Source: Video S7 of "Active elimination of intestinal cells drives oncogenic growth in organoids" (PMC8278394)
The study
The authors grow wild-type mouse small intestine cells together with mouse intestinal cancer cells (Villin-CreERT2, Apc fl/fl, Kras G12D/WT, Trp53 fl/R172H) in 3D organoids and study how the two populations interact. Small clumps are mixed at 2:1 (wild-type:cancer), aggregated and plated in basement membrane extract.

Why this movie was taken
It is the drug-treated member of a pair with a control movie (Video S6). The culture is treated with Z-VAD-FMK, a pan-caspase inhibitor that blocks apoptosis (50 µM in the methods). Magenta is membrane-bound tdTomato in wild-type cells; green is Dendra2 in cancer cells. There is one panel, a 3D reconstruction of confocal stacks (spinning disk, 20x objective). The printed clock runs from 0 h to 40 h over about 33 frames, so roughly 1.25 h per frame if evenly spaced. Scale bar probably 50 µm, as in the matching figure; not stated for the movie.

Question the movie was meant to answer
How do the wild-type and cancer cells in a mixed organoid behave over time when caspases are inhibited?

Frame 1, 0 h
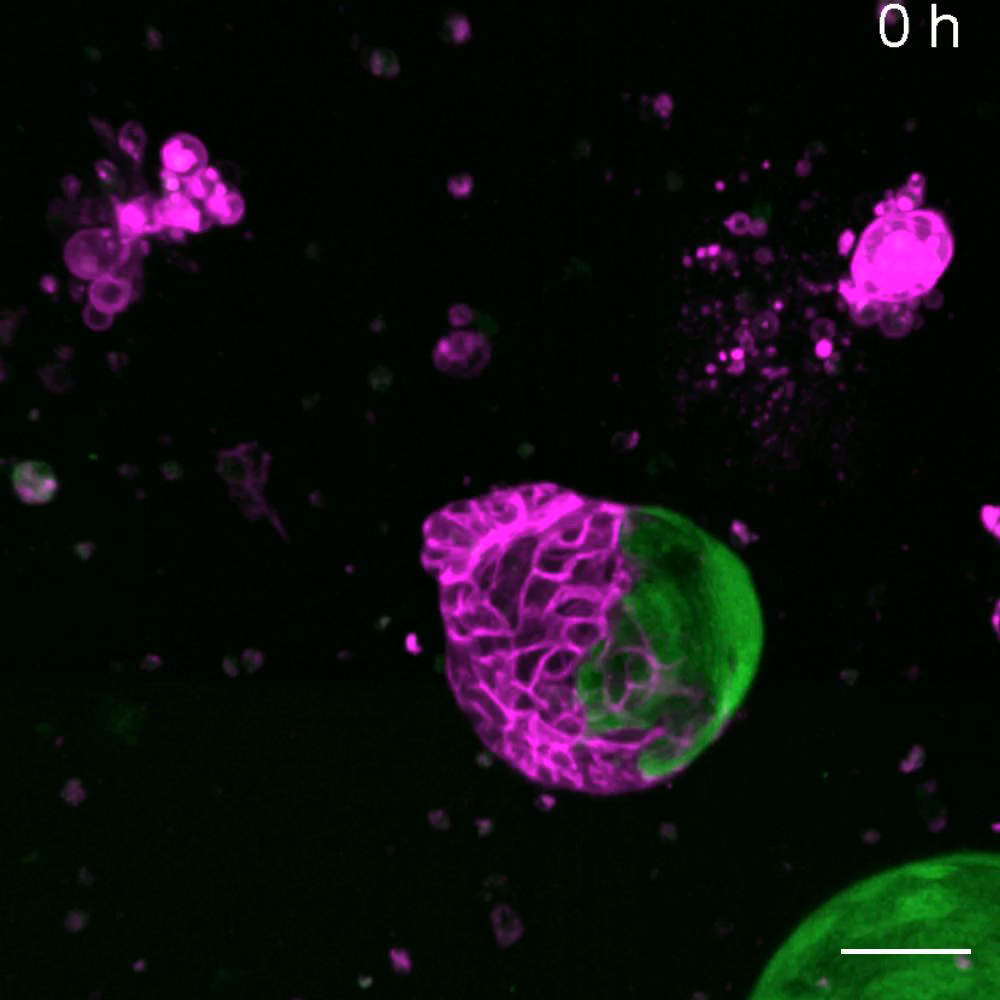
The mixed organoid is a single epithelial shell, probably around a fluid-filled lumen, shared by two genotypes. Membrane tdTomato outlines each wild-type cell, and Dendra2 fills the cancer cells. Wild-type intestinal epithelium normally renews itself from stem cells in crypt-like buds, while older cells differentiate and are shed, usually into the lumen. In the cancer cells, Apc loss keeps Wnt signalling on, mutant Kras drives growth signalling and p53 function is compromised, so they tend to grow as smooth cysts, like the Dendra2-only one nearby.

The experiment asks whether wild-type cells still lose ground to cancer cells when Z-VAD-FMK blocks caspases. If apoptosis is what removes them, they should persist; if they are displaced, extruded or differentiate away, they could still decline.

At the start, wild-type cells hold more than half of the shell. Many are broad and flattened, but those at the pole farthest from the cancer cells are small and crowded into a bulge, possibly a crypt-like bud. The cancer cells form a smooth, thin-walled cap. The border is irregular, with a few wild-type outlines overlapping the cancer territory, either intermingled or on another face of the shell. Tomato-labelled fragments outside are probably remnants of dissociation or earlier shedding, so they do not tell us whether the drug is working.

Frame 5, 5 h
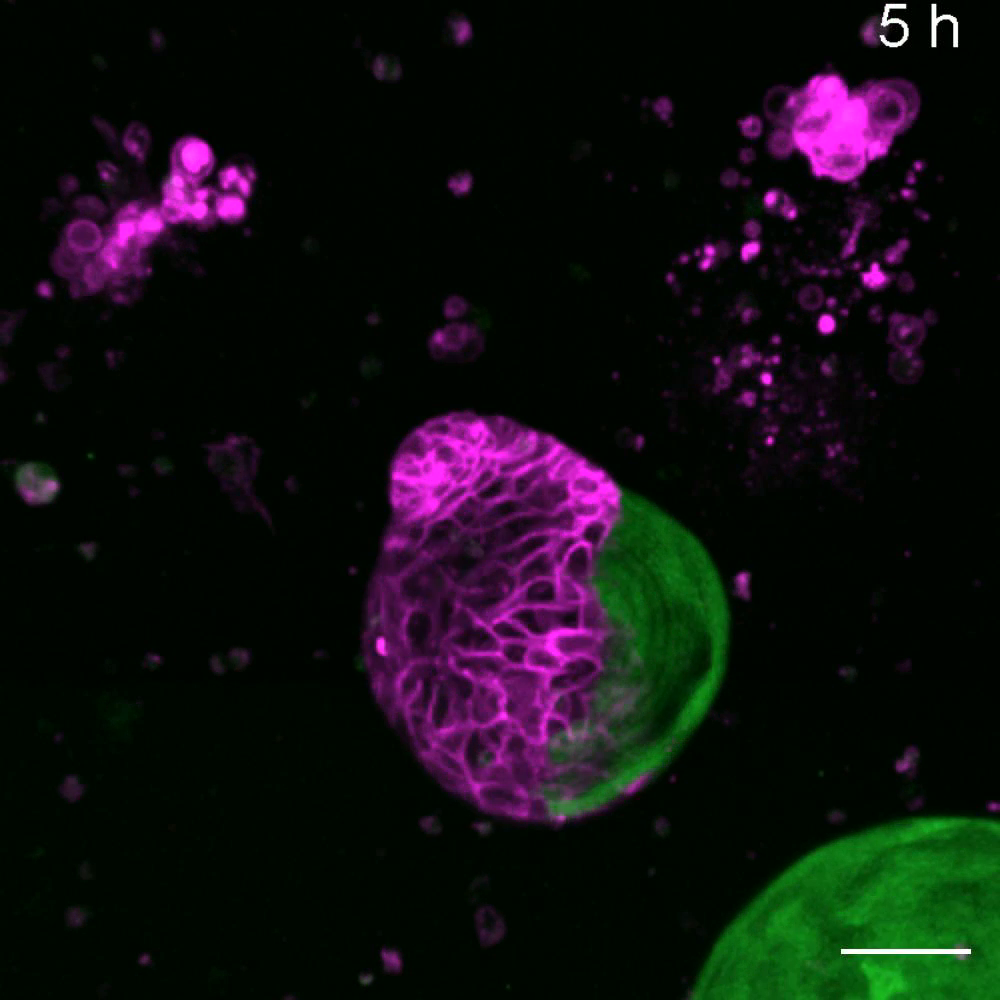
The mixed organoid partly collapses, then inflates beyond its starting size: it is smallest near 2 h and swells steadily to 5 h. Probably it lost luminal fluid through a brief leak, then refilled by ion-driven secretion, a cycle common in cystic organoids. The Dendra2-only cyst nearby enlarges without a dip, so the collapse was not shared by the whole culture.

Wild-type cells still hold more than half the visible shell. As it refills, those on the flank spread into broader outlines, while those in the crowded bulge stay small and densely packed. Stretching explains much of the larger wild-type area, so it is not evidence of cell gain. The shell also turned or reshaped, so the cleaner border cannot yet be read as sorting or advance.

One tdTomato body I grouped with inert remnants is not inert: it moves away from the organoid and changes from a compact mass into a cluster of rounded blebs. It may be migrating while breaking down; if dying, it could be by a caspase-independent route, but this is unproven.

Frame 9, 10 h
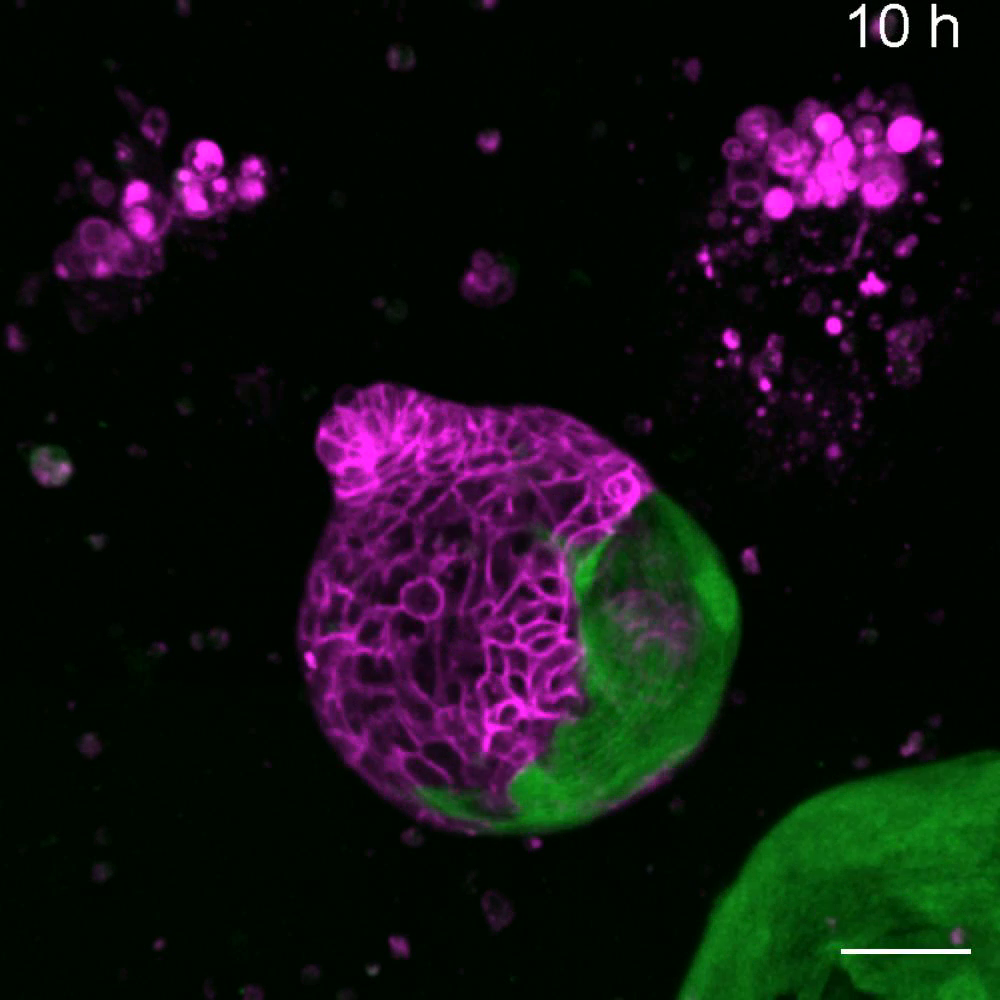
The wild-type epithelium is now shaping a crypt-like bud. Cells in the crowded bulge have become tall and narrow, fanning around a common centre, and the bulge has drawn in at its neck. In wild-type organoids, apical constriction and stem/Paneth cell zones drive such budding, so caspase inhibition and cancer neighbours have not prevented this morphogenesis here.

The shell keeps inflating, becoming about a fifth wider, probably by continued fluid secretion. Flank cells stay broad, but the wild-type cells bordering the cancer cells become a band of smaller, tightly packed outlines. They may be compressed by cancer growth, though division or a tilted view could look similar. From about 8 h, a tongue of cancer cells reaches under the wild-type sheet at the lower pole; slight turning of the shell could contribute. Wild-type cells still hold more than half, with no clear loss.

Outside, the blebbed tdTomato cluster loosens into swollen, rounded bodies, which favours breakdown over migration; how those cells die remains unknown.

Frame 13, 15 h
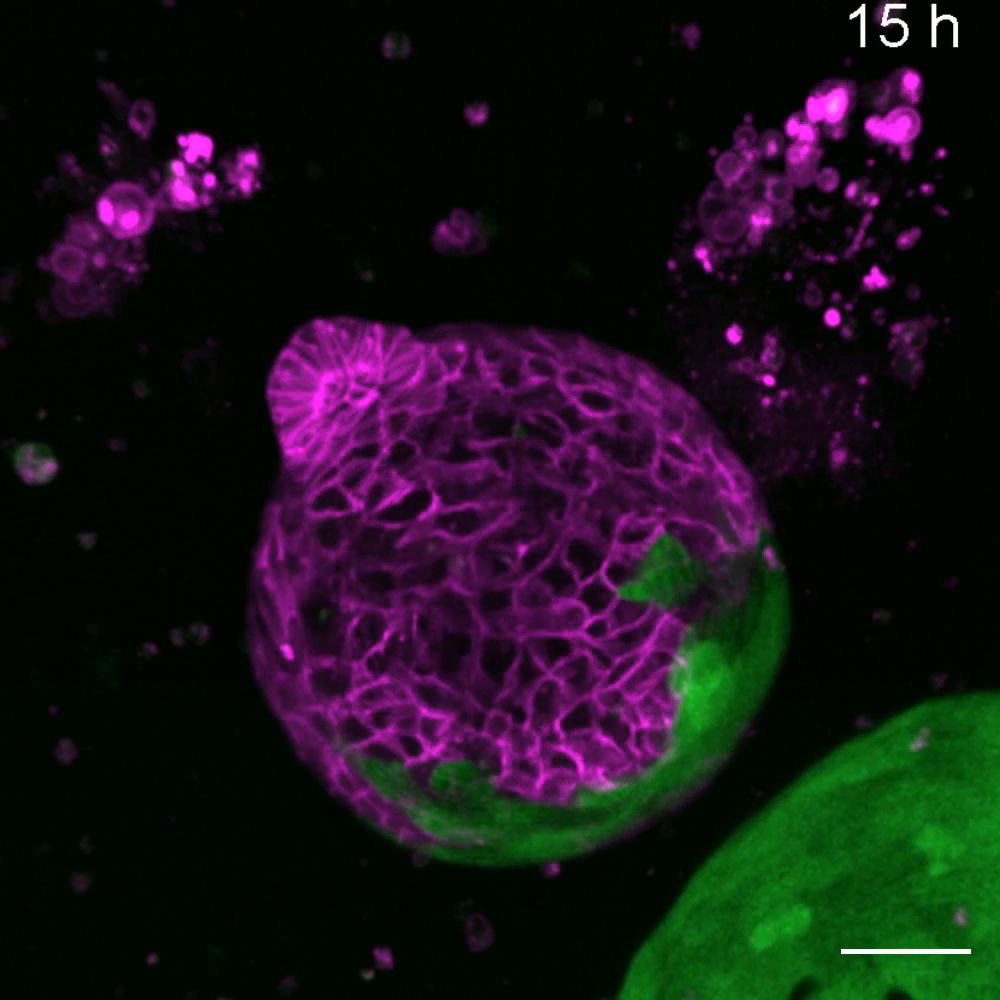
The organoid keeps inflating, becoming nearly a quarter wider, probably because fluid secretion into the lumen still outpaces leakage. Wild-type cells now cover most of the visible shell, but this is not proof that they are winning. The cancer cap shifts from facing us to a rim crescent, and the tdTomato pattern overlapping it disappears by 13 h, so the shell has probably rotated while stretching.

The packed wild-type cells beside the border loosen as the shell expands, although those at the lower margin stay small. This weakens my suggestion of sustained compression by the cancer cells. The border itself becomes more irregular: a small cancer patch narrows away from the main territory from 13 h and sits among wild-type cells by 15 h, either through neighbour exchange or still joined by poorly visible thin cells.

The crypt-like bud becomes rounder, its tall cells arranged radially around a narrow centre, so morphogenesis continues. No wild-type clearance is visible; the detached cells outside continue to disintegrate.

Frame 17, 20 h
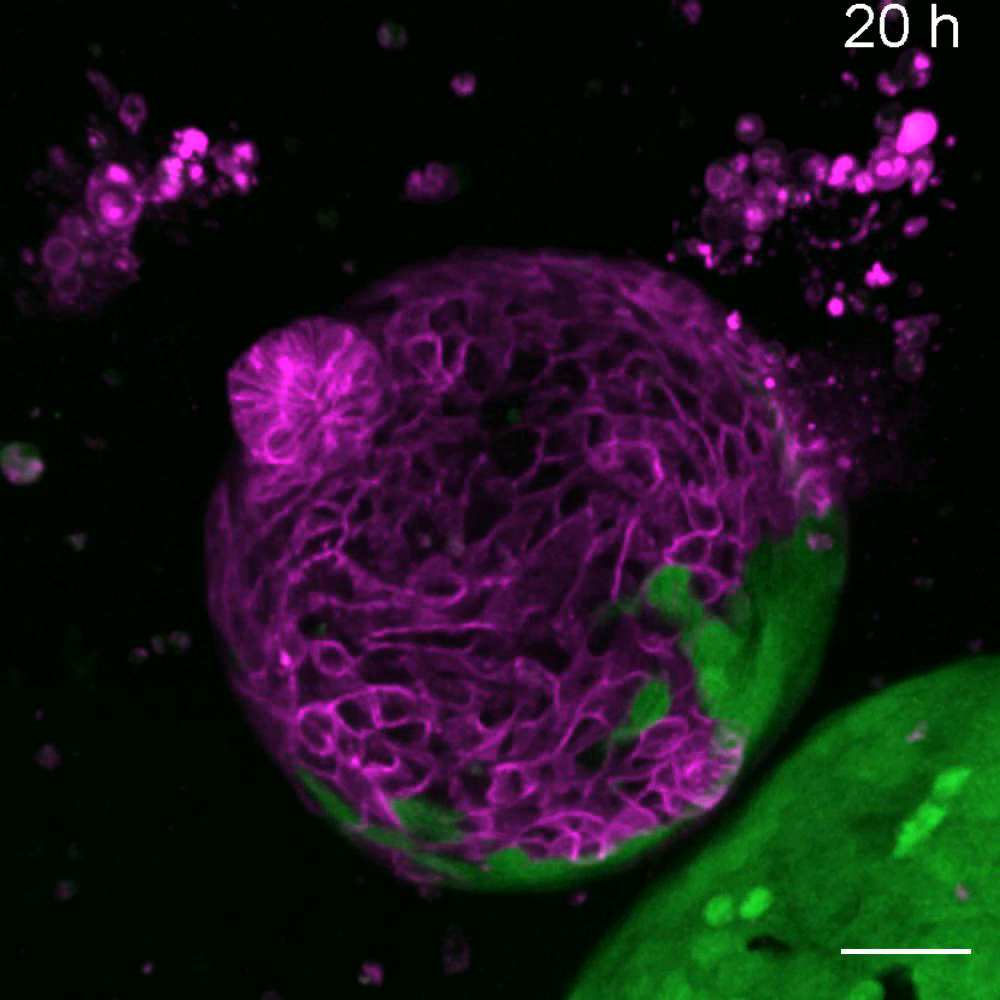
The mixed organoid keeps inflating without a pause, gaining nearly a fifth in width in five hours, while the neighbouring Dendra2-only cyst also grows and nearly touches it. Continued fluid secretion probably drives this, and the wild-type flank cells absorb much of the strain: their outlines become wider and many are drawn out into long shapes. One flank cell stands out at 19 h as a bright, smooth oval and is no longer recognisable at 20 h; it could be rounding to divide or leaving the sheet.

The crypt-like bud stays compact and radially arranged, so its tall cells resist the stretch. Two smaller wild-type clusters tighten beside the cancer cells, one rosette-like at the lower border. They could be new buds or cells crowded by their neighbours.

The border stays dynamic. The cancer patch that looked separate at 15 h lies against the main territory by 17 h, a rounded group stands apart at 19 h and touches it again at 20 h, and a second small group sits among wild-type cells from 19 h. Contacts are thus made and broken within an hour or two. The lower cancer strip thins, though stretching or rotation could explain that. Wild-type cells still cover most of the visible shell, with no clear clearance, but area alone cannot tell us whether their numbers are rising.

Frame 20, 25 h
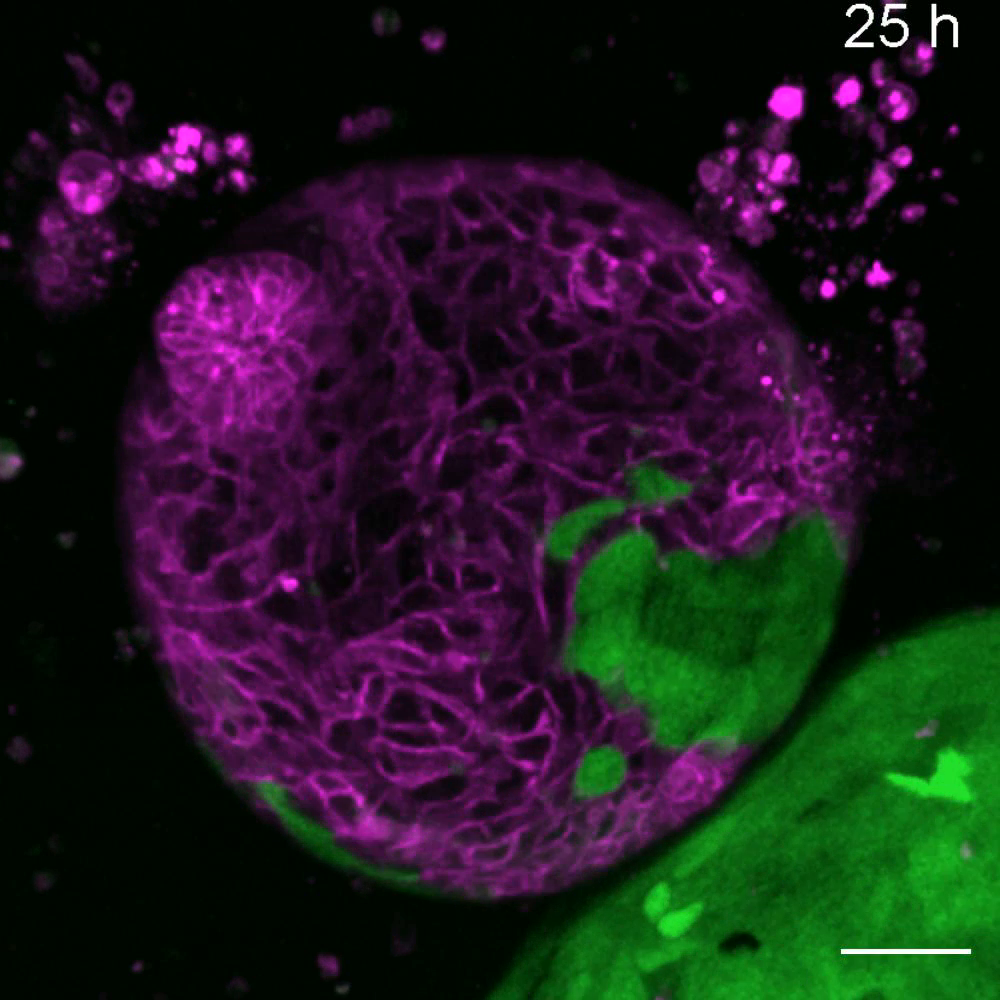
The mixed organoid keeps filling, gaining about 15% in width, which is roughly half again in volume if it is near spherical. More than half of that gain comes after 23 h, so fluid secretion probably still outpaces leakage and the epithelium stays sealed. The wild-type flank yields, with outlines opening into a broad, angular mesh, while the crypt-like bud grows little and keeps its tall, packed cells.

The cancer territory changes from a rim crescent to a broad patch on the face of the shell as its lower strip shrinks from view. A roll about the line joining the bud and the lower wild-type cluster would explain both, although cancer cell spreading may add to it.

The border is still fragmenting. One cancer group stays apart from the main patch throughout and ends rounded among wild-type cells; others separate by 23 h. Stretching and neighbour exchange could both contribute. Wild-type cells still cover most of the visible shell, without obvious clearance.

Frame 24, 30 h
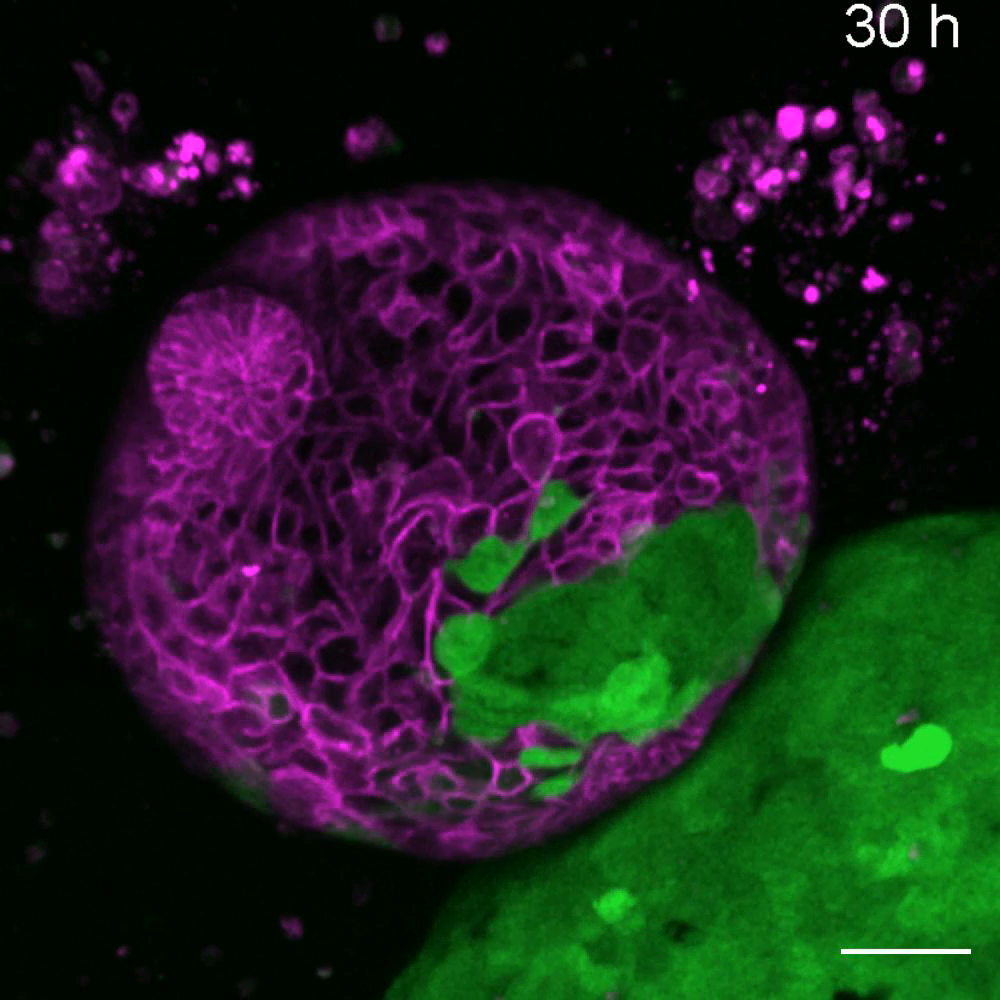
The mixed organoid switches from filling to deflating. It swells until about 28 h, then loses roughly a tenth of its width by 30 h, about 30% of its volume if near spherical. Luminal fluid has probably leaked through the epithelium, although absorption or contraction could contribute. The Dendra2-only cyst keeps expanding and presses against its flank, so the loss is not shared; pressure from that neighbour may help drive it.

As tension falls, the wild-type flank cells recoil from a stretched, angular mesh into smaller, rounder, sharper outlines, showing that much of their earlier spreading was reversible. The crypt-like bud keeps its size and stands out as a rounded rosette.

Cancer cells bunch up too: the stretched main patch becomes a cobblestone of rounded cells at 29 h, with rounded swellings at its edges by 30 h. Wild-type strands still separate it from the upper cancer groups, while the rounded lower group lengthens and appears as two pieces from 27 h. Intermixing therefore persists.

A small tdTomato body shows inside the outline of an upper cancer group at 29 h and is faint by 30 h. It may be a wild-type fragment that these cells have engulfed, or one lying above or below them. It suggests that limited shedding or fragment uptake can still occur under the drug, without obvious clearance of the wild-type sheet.

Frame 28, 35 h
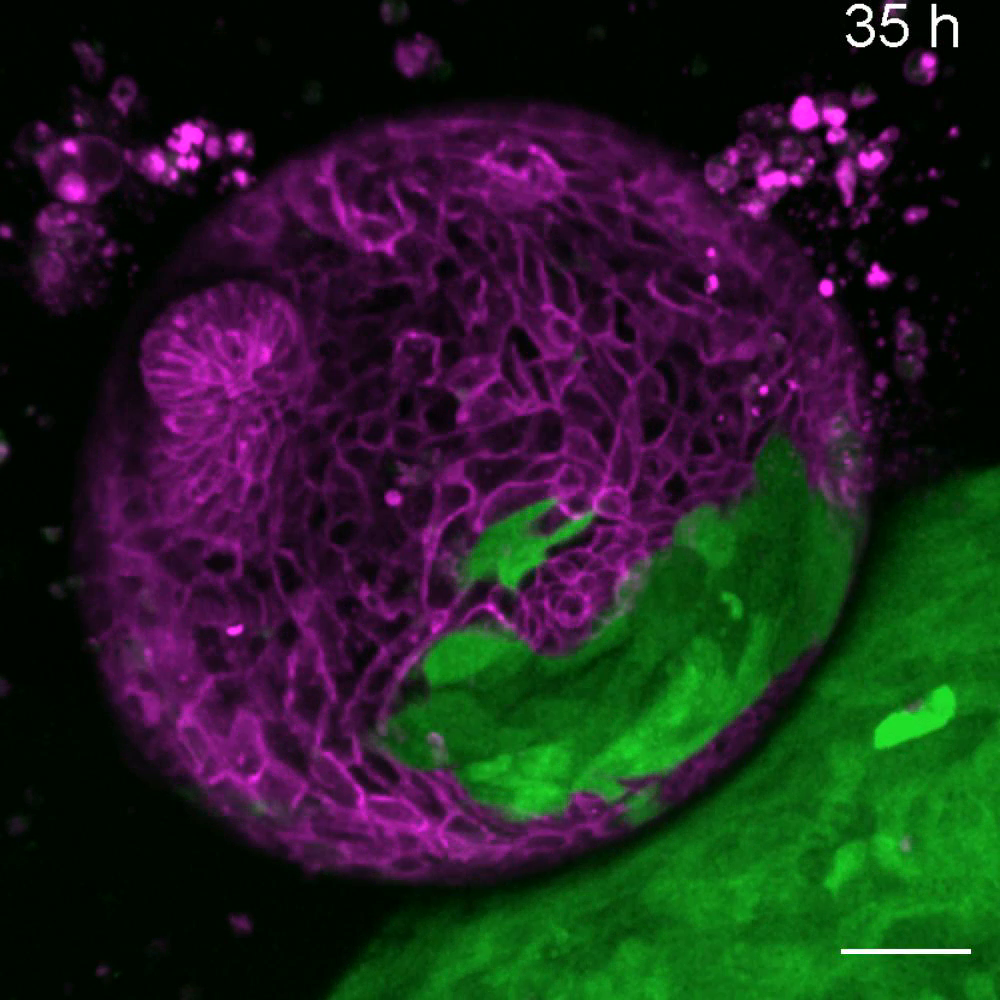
The mixed organoid refills, gaining about a tenth in width by 35 h and returning to about its 28 h peak, so its leak was temporary and the epithelium has probably resealed while secretion continues. The Dendra2-only cyst keeps growing against it, which weakens my idea that neighbour pressure drove the deflation.

Wild-type flank cells stretch again, and those along one side of the cancer patch become elongated parallel to its edge. The crypt-like bud keeps its tall cells. Between the main cancer patch and the upper cancer group, by contrast, wild-type cells draw together from 32 h and form a cobblestone of small outlines by 34 h; local crowding, division or a new bud could explain this.

Cancer swellings flatten under the renewed stretch. The two upper groups meet by 32-33 h, part briefly at 34 h, and are a forked island still apart from the main patch at 35 h. The lower strips now largely merge with that patch, so they were not stably isolated.

A faint tdTomato body sits at the edge of the main cancer patch from 32 h and stays there. It may be a shed or engulfed wild-type fragment, or one lying at another depth. Wild-type cells still cover most of the visible shell, without obvious clearance.

